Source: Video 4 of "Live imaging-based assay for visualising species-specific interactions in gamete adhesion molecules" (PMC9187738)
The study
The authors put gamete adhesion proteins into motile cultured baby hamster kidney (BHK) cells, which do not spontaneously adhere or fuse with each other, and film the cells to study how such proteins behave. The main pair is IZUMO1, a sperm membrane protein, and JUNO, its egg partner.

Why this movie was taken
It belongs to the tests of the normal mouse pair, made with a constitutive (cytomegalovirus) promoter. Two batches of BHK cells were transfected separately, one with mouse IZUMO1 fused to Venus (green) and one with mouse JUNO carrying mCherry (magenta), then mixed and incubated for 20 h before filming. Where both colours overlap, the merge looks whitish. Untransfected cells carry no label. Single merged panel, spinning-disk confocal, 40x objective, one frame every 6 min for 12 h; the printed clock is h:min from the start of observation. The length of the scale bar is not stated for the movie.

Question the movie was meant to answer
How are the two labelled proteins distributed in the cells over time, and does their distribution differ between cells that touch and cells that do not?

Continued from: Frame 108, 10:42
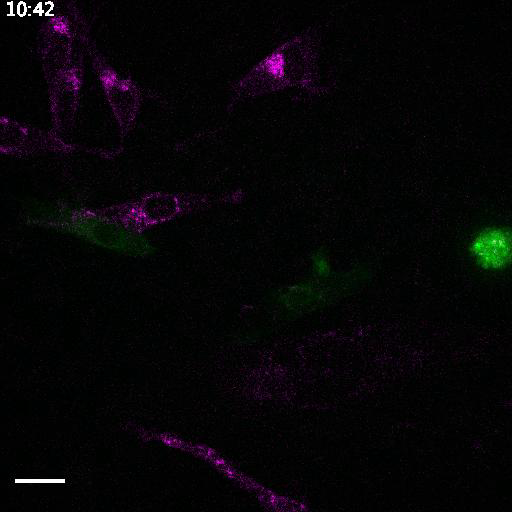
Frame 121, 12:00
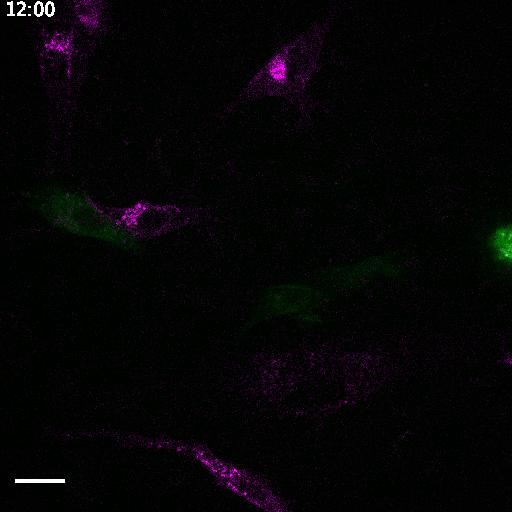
The dim IZUMO1 daughter and the JUNO daughter stay side by side to the end without building a sharp doubly labelled border. The JUNO cell shortens its far process, and its perinuclear vesicles regroup into a cluster facing the IZUMO1 cell by 12:00, probably a reassembling Golgi or gathered endosomes. A narrow JUNO-bearing edge follows the IZUMO1 cell, but the double label remains faint and grainy, again suggesting too little IZUMO1 to trap much JUNO, although bleaching or focus could hide weak enrichment.

The other dim IZUMO1 daughter resorbs its bright protrusion by about 11:06 and extends a thin lamella instead. The strongly expressing IZUMO1 cell has now been round for more than three hours, favouring mitotic arrest or detachment over normal division. The JUNO sisters lose their fine link and move on.

Over 12 h, both proteins condensed mainly at IZUMO1–JUNO contacts, never at JUNO–JUNO ones, and no fusion was visible.

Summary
IZUMO1 and JUNO, shown by separate BHK cells, probably diffuse in their membranes until a partner opposite traps them, concentrating both at the contact. At 00:00 a JUNO cell already has doubly labelled contacts with a strongly and a dimly expressing IZUMO1 cell. The first is lost by about 00:48 as the cells part, and a thread to a second JUNO cell breaks by 00:54; the contact with the dim cell shrinks into strands that vanish by 04:36. The strong IZUMO1 cell turns back, and enrichment returns where it meets the JUNO cell, which has rounded and divides (04:12–05:12). When it withdraws, the contact draws out into tethers, the last failing by 06:00; a doubly labelled speck then travels to the JUNO daughter, and the remnant there fades by 06:42. A dim IZUMO1 daughter forms another enriched contact at 07:30, lost by 08:12 as its JUNO partner rounds for division. Its final side-by-side contact with a JUNO daughter stays weak through 12:00. The bond therefore holds motile cells only temporarily; migration and division continue, and no fusion is visible.

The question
The movie answers this partly: clearly for contact dependence, less so for overall surface distribution. In cells without an opposite partner, both proteins lie mainly around the nucleus and diffusely through the cell, with JUNO often in a compact, Golgi-like cluster (06:54, 12:00). Where IZUMO1 and JUNO cells touch, both gather into lines, patches or bars (00:00, 05:06, 07:42). Enrichment appears with contact and disappears after separation (00:00–00:48, 04:12–06:42), whereas JUNO–JUNO contacts show no comparable doubly labelled border (06:54). JUNO stays at these contacts, unlike in IZUMO1-expressing COS-7 cells bound to eggs, where JUNO was largely excluded from the established interface (PMC4660202). Not every mixed contact condenses strongly (10:42, 12:00). Few cells, one optical plane, overlapping membranes, uneven expression and strong intracellular signal limit quantification. The lack of visible fusion in so few cells does not contradict the reported fusion of BHK cells by IZUMO1 alone (PMC9671554).

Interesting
1. IZUMO1 cells carry doubly labelled perinuclear spots, which both dim daughters inherit (05:12–06:54). They could be trans-endocytosed complexes. Bleed-through is unlikely, because the far brighter IZUMO1 cell shows proportionally much less JUNO signal over its cytoplasm. Confidence in uptake is moderate: the spots' origin was not seen, and autofluorescence could contribute. Single-label controls, surface-quenchable tags, endosomal markers and dynamin inhibition would test this.

2. When the tether breaks, a bound cluster stays on the JUNO daughter and a doubly labelled speck moves up to that cell within about 20 min (06:00–06:18); the cluster fades by 06:42. The JUNO cell probably reels in IZUMO1-bearing membrane torn from its partner. In the same study's Video 5, titled for IZUMO1 translocation to a JUNO cell, a tether breaks likewise and IZUMO1 spots remain on the JUNO cell. Confidence in the remnant and the speck's movement is high, but in membrane transfer only moderate. A donor-membrane dye, z-stacks and correlative electron microscopy could distinguish transfer from protein shedding.

3. The same dim IZUMO1 lineage makes sharp streaks on one JUNO cell's tail (07:42) but little enrichment beside another's body (10:42–12:00). IZUMO1 dose, JUNO surface level or contact geometry may set a threshold. Confidence is low to moderate, given bleaching and focus. Titrated inducible expression, surface-antibody calibration and micropatterned cell pairs could separate these.

